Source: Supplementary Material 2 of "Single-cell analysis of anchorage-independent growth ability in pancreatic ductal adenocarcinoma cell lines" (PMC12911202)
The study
The authors culture eight human pancreatic ductal adenocarcinoma (PDAC) cell lines, five epithelial-type and three mesenchymal-type, as isolated single cells without attachment, and follow each cell by time-lapse imaging to compare growth between lines.

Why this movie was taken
It is one of the time-lapse recordings of a PDAC line in the microwell slide. The caption and frames do not name the line; from file order it may be PK-8 (epithelial-type), but this is unsure. No drug treatment is described. Cells sit in microwells 50 µm in diameter and depth, coated with MPC polymer to prevent attachment; wells have holes in the bottom through which medium is drained at seeding. The walls separate cells, but the medium is shared. Single panel, greyscale transmitted-light view with no fluorescent marker, 10x objective, one image every 15 min; the printed clock runs from 0h00m to 61h00m. No scale bar; the well size gives the scale. Wells that a cell leaves or another cell enters were excluded from the authors' counts.

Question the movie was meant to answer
What does each isolated, unattached cell do over about 60 h, and does the number of cells in its well change?

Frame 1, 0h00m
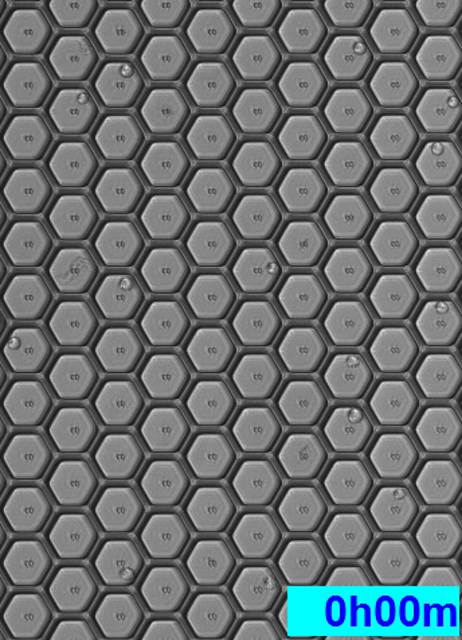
Single pancreatic cancer cells begin here with both usual supports removed: a substrate to grip and a neighbour to touch. The MPC polymer resists protein adsorption, so integrins have little fibronectin or vitronectin to bind, and the walls prevent cadherin contacts between wells, although secreted factors can still pass through the shared medium. In normal epithelia, losing integrin–FAK signalling stalls the cycle in G1 and can trigger anoikis, a detachment-induced apoptosis. PDAC cells usually carry mutant KRAS, which can keep ERK and PI3K–AKT signalling active without anchorage. The experiment asks, cell by cell, whether that suffices for division, mere survival or neither.

About fourteen wells hold what looks like one cell each, and most wells are empty apart from the paired drain-hole marks. Most cells are smooth, refractile spheres roughly 13–15 µm across, as expected when cortical actomyosin tension is unopposed by adhesion. None has spread, and none is visibly a doublet. They rest off-centre near the walls, probably where seeding left them. Three or four, mainly in the lower part of the array, are granular and ragged-edged, so they may already be damaged or dying, perhaps from dissociation; a still image cannot separate that from blebbing in a live cell. Faint irregular material in a few other wells is probably debris.

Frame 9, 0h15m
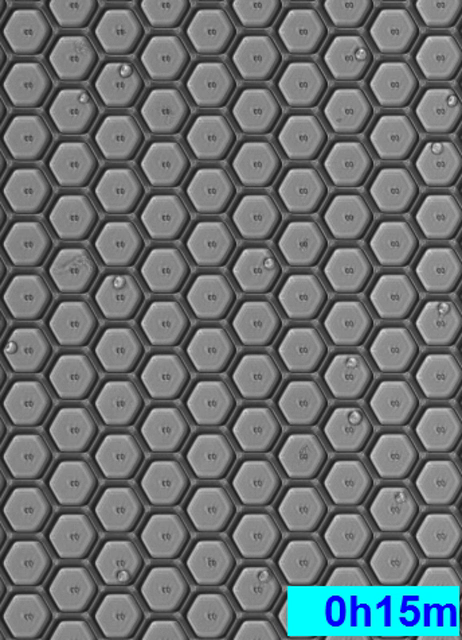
The cells remain single and unattached, and 15 minutes is too short to show whether they can grow. All fourteen occupied wells still hold one cell, and none has divided or spread. Several cells have shifted about 5-8 µm within their wells, in different directions while the walls stayed still, so neither stage drift nor one uniform current explains it. With no adhesions to hold them, the cells are probably rolling or settling in residual local flow, perhaps nudged by cortical blebbing. Crawling is unlikely, since none shows a lamella or an elongated shape.

The ragged cell in the lowest occupied well now has a rounder, smoother outline. That weakens the earlier suggestion that its roughness meant damage: reversible blebbing, in which actomyosin pulls the membrane back onto the cortex, would fit, but so would rotation or a change in focus. The other granular cells remain ambiguous.

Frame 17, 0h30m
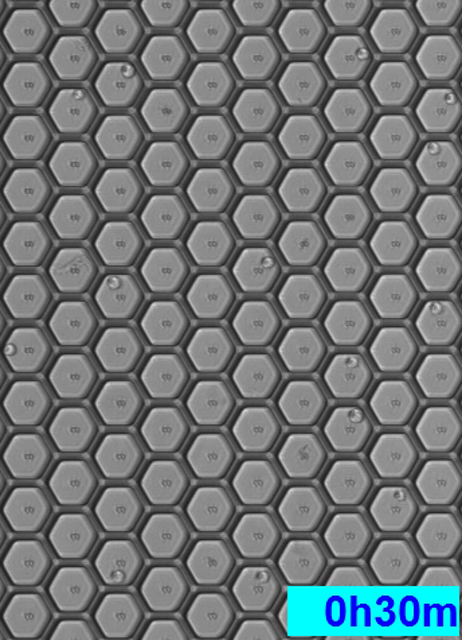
The cancer cells are still unattached singles, moved more by their surroundings than by their own machinery. All fourteen occupied wells keep one cell, with none dividing, spreading or clearly swelling. Four cells slid roughly 5–8 µm along or beside their walls, all toward the same side of the array, while most others moved only 1–4 µm and a couple went slightly the opposite way. Loose debris in some otherwise empty wells also rearranged, which supports passive transport: weak flow through the drain holes or thermal currents could probably move a cell that has no integrin grip. Since the larger shifts share a direction, a common current is more plausible than the last note allowed, though it acts unevenly from well to well.

Granularity looks different in several cells, but focus shifted slightly too, so these changes do not establish blebbing, recovery or death. Any commitment to divide, arrest or die is not yet visible.

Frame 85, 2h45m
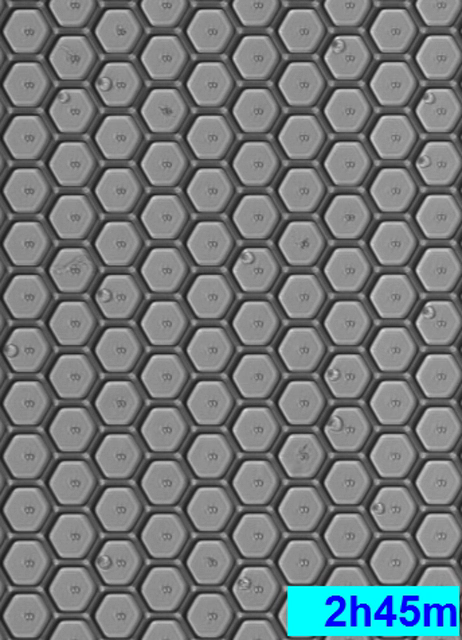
The cancer cells are still unanchored, and something outside them is carrying them all the same way. Over 2¼ hours, thirteen of the fourteen cells travelled roughly 10-30 µm, mostly gliding along their walls, and gathered on the same side of their wells. They came from both ends of the array's long axis, while the cell already resting on that side barely moved. That pattern fits a shared force, probably slow flow or a slight tilt letting cells settle. This strengthens the passive-transport reading and argues against most of the early scatter being self-driven. The speed alone would not rule out crawling, but no cell elongates or extends a lamella.

Such free sliding implies that the MPC surface is still blocking firm integrin attachment; on adhesive plastic, many epithelial cancer cells would have begun flattening by now. Every well keeps its single, rounded cell, with no division or fragmentation. The granular cells stay intact but ambiguous, so survival this early says little about anoikis resistance.

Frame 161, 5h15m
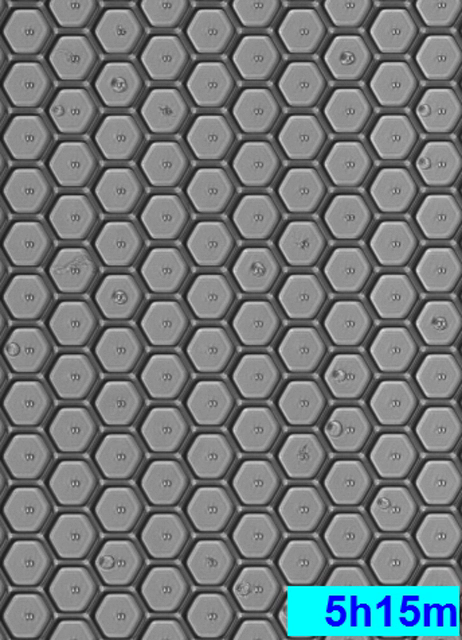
The cancer cells remain single and unanchored, and five of the fourteen have now left the wall and come to rest over the drain holes, about 15 µm away. They arrived separately: one by 4h30m, three by 4h45m and one by 5h00m. The shared endpoint suggests capture by weak suction through the holes or by a slight dip in the floor, rather than crawling, since none elongates or extends a lamella. Most other cells stay near the wall, some sliding along it. The one-sided gathering reported earlier was therefore temporary, so a steady tilt or uniform flow cannot be the whole explanation.

Leaving the wall shows that these cells had not anchored there; staying over a hole could reflect trapping and does not demonstrate adhesion. The paired holes seen through a cell mimic internal structure, so they should not be read as division or fragmentation. No tracked cell has clearly divided, spread or died, and KRAS-supported survival remains untested.

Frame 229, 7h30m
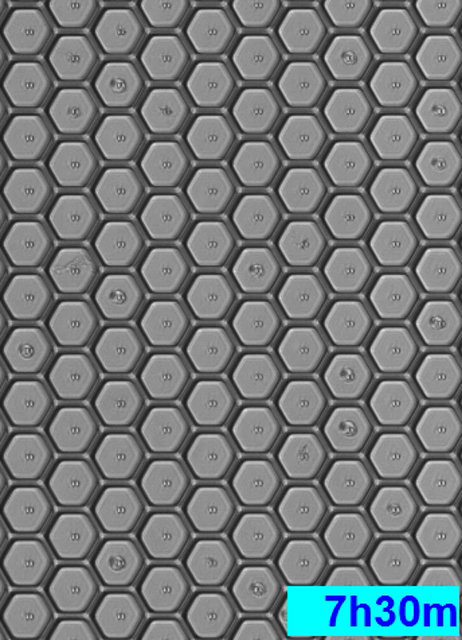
The cancer cells are still being positioned by the well rather than by adhesion or migration. The nine tracked cells that were still beside or near a wall have joined the five over the drain holes, most moving about 10–15 µm. They arrived in turn: one by 5h30m, another by 6h00m, two by 6h15m, two by 6h30m, one by 6h45m, one by 7h00m and the last by 7h15m. The hold is already imperfect: one of the earlier five rolled about 6 µm off at 6h30m and was back by 6h45m, and one of the newcomers was off at 7h00m and back 15 minutes later. Loose debris in one otherwise empty well has also drawn in around the holes. This strengthens the view that the holes or a dip in the floor passively trap whatever cannot grip, and such quick losses argue against firm sticking at the hole rims.

Each well keeps one rounded cell, with no division, spreading or clear breakup. If these cells double in roughly 30 h on plastic, only about three divisions would be expected among fourteen by now, so zero fits a lag after dissociation or chance as well as anchorage-loss arrest.

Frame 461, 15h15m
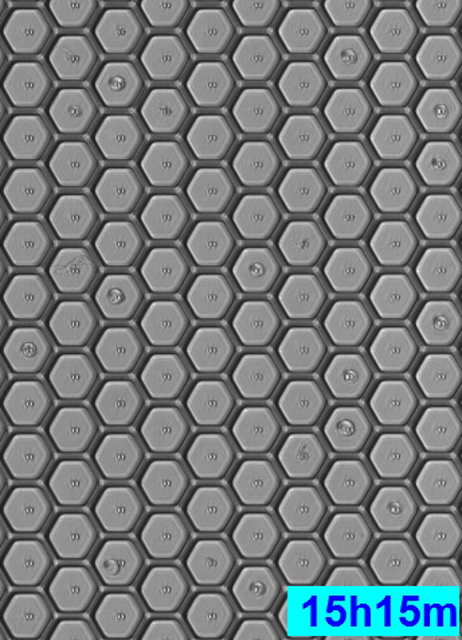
The cancer cells are still unattached, and their hold over the drain holes proves loose and reversible. Most of the fourteen have rolled roughly 5–13 µm off their holes at least once and come back, usually within 15–30 minutes: two slipped off at 10h00m and were back by 10h15m, another at 10h45m was back by 11h00m, and some cells have done so several times. One cell now sits beside its holes. This weakens the earlier idea of sticking at the rims and favours a shallow trap disturbed by small flows, with cortical blebbing or rotation as possible contributors; no cell elongates or extends a lamella.

All fourteen cells remain single, with no clear division or breakup. If the doubling time were about 30 h, roughly six divisions might be expected by now, so chance alone explains zero less easily. A lag after dissociation, slow cycling or G1 arrest from lost integrin signalling all remain possible. Persistence of intact outlines fits anoikis resistance, but death can come later and viability is unmeasured; the smaller, darker granular cells remain ambiguous.

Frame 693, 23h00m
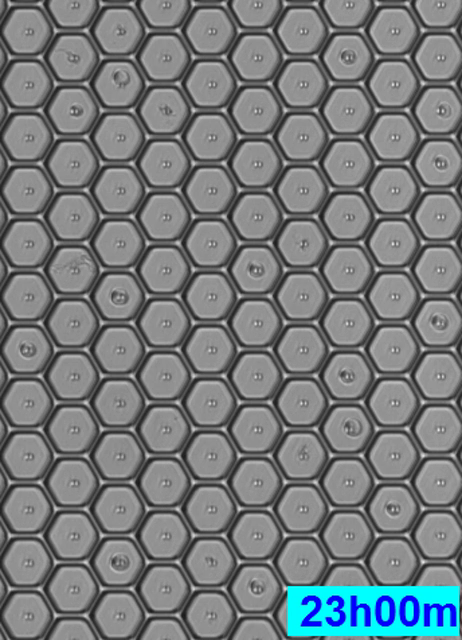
The cancer cells still show no adhesive hold and no proliferation. Nearly all have rolled roughly 6–16 µm off their drain holes, typically for one or two 15-minute images at a time. One cell near the upper end slips repeatedly, leaving and returning many times between 15h30m and 22h15m. Another stays away for almost three hours, from 19h45m to 22h30m, regains its holes by 22h45m and is off again at 23h00m; the smallest granular cell is off from 20h00m to 21h15m. The excursions are staggered and most neighbours stay put, so no single array-wide jolt explains them. Small local flows, or cortical blebbing and rotation tipping a round cell out of its shallow trap, probably contribute; no lamella suggests crawling.

All fourteen cells remain single, without clear breakup. Unhindered cycling with a 30 h doubling time should have produced about ten divisions, so chance is now a poor explanation. Prolonged lag, slow cycling or G1 arrest from lost integrin signalling fit better, but this movie cannot separate them. Intact outlines favour survival; the changed focus makes the darker cell interiors unreliable evidence of death.

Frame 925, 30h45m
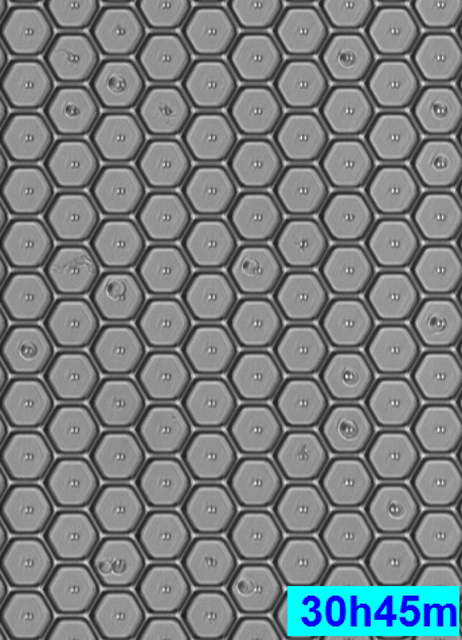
One pancreatic cancer cell has now divided without anchorage. In a well near the lower end, a single large sphere still present at 26h30m is two smaller, similar-sized bodies at 26h45m, so the visible furrowing took no more than about 15 minutes. In the hours before, its outline had become the broadest of the fourteen, as expected of a cell that grew through interphase. The pair stays together through 30h45m, shifting and turning over its drain holes. Entry from next door is unlikely, since the other thirteen cells are all still in their wells, and two smooth bodies lasting four hours argue against apoptotic fragmentation. The furrow therefore ingressed without substrate traction, as it also does in suspended fibroblasts (PMC5058720). Whether the daughters have been cut apart is not resolvable: an unsevered midbody, cadherins or the trap alone could hold them together.

A cell already committed to S phase at seeding would usually divide within about 10–15 h, so this one probably passed G1/S in suspension, although a delayed G2 is possible. That rules out complete arrest across these cells, but one division against roughly fourteen expected for a 30 h doubling time still points to slow or blocked cycling in most. The other thirteen remain rounded singles, some still slipping off their holes and returning.

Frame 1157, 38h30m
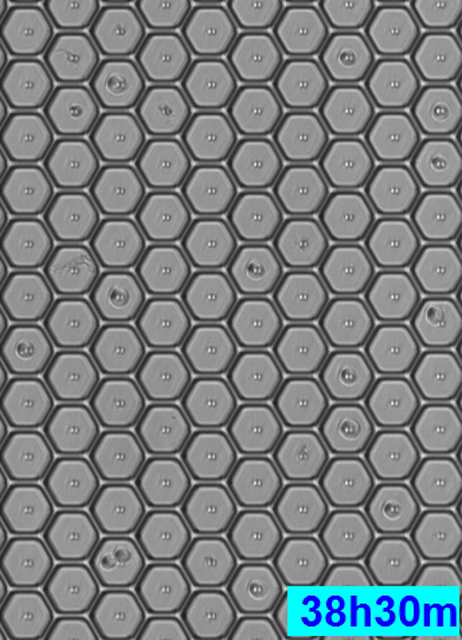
The two daughter cells have stayed together for about 12 h since their division, while the other thirteen cells remain unanchored singles. The pair's axis swings repeatedly, and the two similar-sized bodies remain touching even when they shift off the drain holes, so something joins them beyond the trap. An uncut midbody is a serious candidate. Adherent cells usually complete abscission within a few hours, but in suspended fibroblasts that last cut stalls because integrin–FAK signals are needed to recruit the ESCRT machinery (PMC5058720), and cells lacking a G1 block can cycle on as joined doublets (PMC3741384). In another recording from this study, a pair rejoined into one larger sphere about 13 h after it appeared, as a regressing furrow would do. Cadherin contacts could instead hold two fully separated daughters and partly replace lost integrin survival signals; no marker separates these. Neither body has divided again, which a 30 h cycle would not yet require.

Among the singles, staggered slips off the holes and returns continue; the lowest cell left and came back at least three times, again with no spreading. About twenty divisions would be expected by now with a 30 h doubling time, so one strengthens the case for slow or blocked cycling in most cells. One small granular cell near the upper end remains the most compact and darkest of the singles, possibly damaged or quiescent. No cell clearly breaks up.

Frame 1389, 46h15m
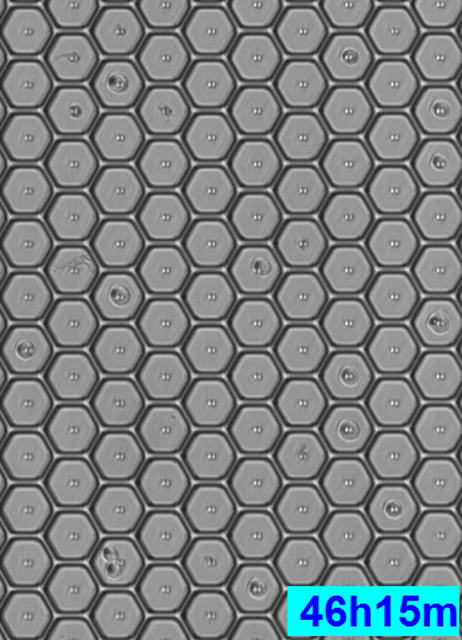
The daughter pair has held together for about 20 h, still as two bodies. It has not compacted; its long axis and outline area have instead increased since about 30h, by very roughly a tenth and a fifth respectively, so the daughters are probably growing. Its axis swings through most orientations while a cleft still separates the bodies. If cadherins join them the contact is limited, since strong junctional tension usually flattens the boundary and rounds the pair; PK-8 cells gathered into spheres begin to fuse at the surface after about 5 h (PMC10690954), though this movie's line is uncertain. A dumbbell shape lasting this long also fits two lobes still joined by an uncut midbody.

The other thirteen cells remain unspread singles, so still only one division has occurred, against roughly 27 expected for a 30 h doubling time. That favours sustained arrest or very slow cycling in most over a simple post-dissociation lag.

At 41h00m four singles in separate parts of the array sit off their holes together, most of them back within 15 minutes. With each cell slipping this often, four at once is about what independent slips would produce, so a shared disturbance is not needed to explain it.

The small granular cell stayed off its holes from 43h15m to 44h00m and appeared compact and round, so its small size is real. It has not fragmented.

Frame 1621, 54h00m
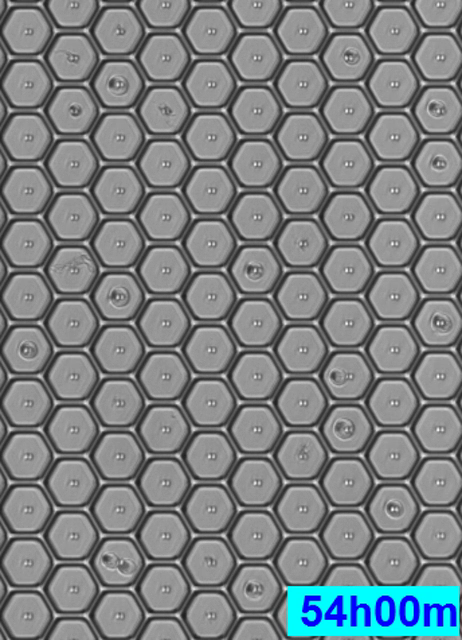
The number of cells per well has not changed: thirteen unspread singles and one daughter pair. With a 30 h doubling time about 35 divisions would be expected by now, so most cells remain in arrest or very slow cycling. The daughters are at least 27 h past their division and neither has redivided. That is still compatible with a 30 h cycle, so it cannot yet show whether the progeny keep the ability to grow without anchorage. They stay joined as the pair turns, and the persistent cleft again argues against strong compaction and leaves incomplete abscission possible.

Singles still slip off their holes and return at different times, mostly toward the same side. A weak standing flow or tilt therefore probably sets the direction, while each cell's hold on its shallow trap sets the timing. How often a cell slips differs persistently: two cells have hardly left their holes for a day, while others do so every few hours.

The small granular cell was off its holes from 49h15m to 50h45m and then returned without fragmenting. No single visibly breaks up, which fits resistance to anoikis, although viability is unmeasured.

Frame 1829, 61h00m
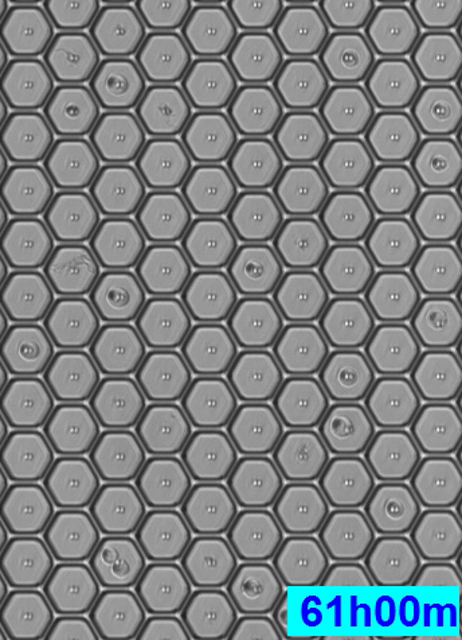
The recording ends with survival of intact cells far more common than division: one of fourteen tracked cells has divided, leaving thirteen unspread singles and one daughter pair. Unhindered cycling with a 30 h doubling time would predict about 43 divisions by 61 h, so most cells are probably arrested or cycling very slowly. Yet many undivided cells have kept growing. Since about 28h, at nearly constant focus, at least nine of the thirteen singles have broadened by roughly 6–13%, while the small granular cell and one other have not changed measurably; if the cells are near-spherical, that is about a 20–40% gain in volume. Cells that are dead or dying would not be expected to enlarge this way gradually, so biosynthesis, perhaps driven by KRAS–PI3K–mTOR, probably continues while division stalls, although slow osmotic swelling is possible.

The daughters are now at least 34 h past their division and neither has redivided, slightly beyond the assumed cycle, an excess too small to show arrest. They remain touching while their axis swings and the cleft persists, which fits limited cell–cell contact or an uncut midbody.

One single spent over an hour off its holes before regaining them by 56h30m, and others slipped off later, still without lasting anchorage. No tracked cell fragments. A rounded edge emerged from behind the clock by 59h45m, possibly a cell in a hidden well, so fourteen covers only the visible wells.

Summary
Single pancreatic cancer cells are denied both a substrate to grip and contact with neighbours, so any growth must run on internal signalling (in PDAC, usually mutant KRAS) and on soluble factors in the shared medium. Fourteen visible wells start with one rounded cell each. No cell ever spreads. By 2h45m most had slid to the same side of their wells, and by 7h30m all fourteen had reached the drain holes. They later slipped off and returned at different times, usually within 15–30 minutes, probably moved by weak flow and held in shallow traps rather than by adhesion.

Between 26h30m and 26h45m one cell, by then the broadest in the field, divided without traction from a substrate. Its daughters stayed together, turning as a pair, until 61h00m, and neither redivided. The other thirteen remained single and outwardly intact, and most slowly enlarged. With an assumed 30 h doubling time, about 43 divisions would be expected by 61 h, so most cells were probably arrested or cycling very slowly while still growing. The movie cannot say which, or why.

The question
The movie answers the question partly. The number of cells rises from one to two in one of fourteen visible wells and stays at one in thirteen; no tracked cell left its well, was joined by another or broke up. All wells hold singles at 0h00m and 15h15m. The dividing cell is still single at 26h30m and is a pair at 26h45m, and the pair is plain at 38h30m and 61h00m. Whether the pair is two fully separated cells is not shown. What the thirteen undivided cells are doing is answered only in part: gradual enlargement suggests that most are alive, but cannot separate arrest from slow cycling. There is no attached control, the line is uncertain, and at least one well is hidden by the clock.

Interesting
1. The daughters stay joined for at least 34 h, yet keep a cleft between them. Abscission may be incomplete: in suspended fibroblasts the final cut stalls without integrin–FAK signals (PMC5058720), and in another recording from this study a pair rejoined into one sphere after about 13 h. Limited E-cadherin contact is the main alternative. Persistent contact is certain, its cause is not. A midbody and membrane marker, with calcium chelation or E-cadherin blockade, would test it.

2. At least nine of the thirteen undivided cells broadened by roughly 6–13% between about 28h and 61h. Growth, perhaps through mTOR, may continue while division stalls. Confidence is moderate: focus was nearly constant and the small granular cell did not broaden, but outline width is not volume and swelling is possible. Volume imaging with a FUCCI cell-cycle reporter would test it.

3. One small, granular cell near the upper end neither grows measurably nor fragments up to 61h00m. It could be quiescent, damaged, or dead without breaking up. Its small size is fairly sure, its state is unknown. A caspase-3/7 reporter with a membrane-integrity dye, then replating on adhesive plastic, would distinguish these, and replating would also show whether arrest in the other singles is reversible.

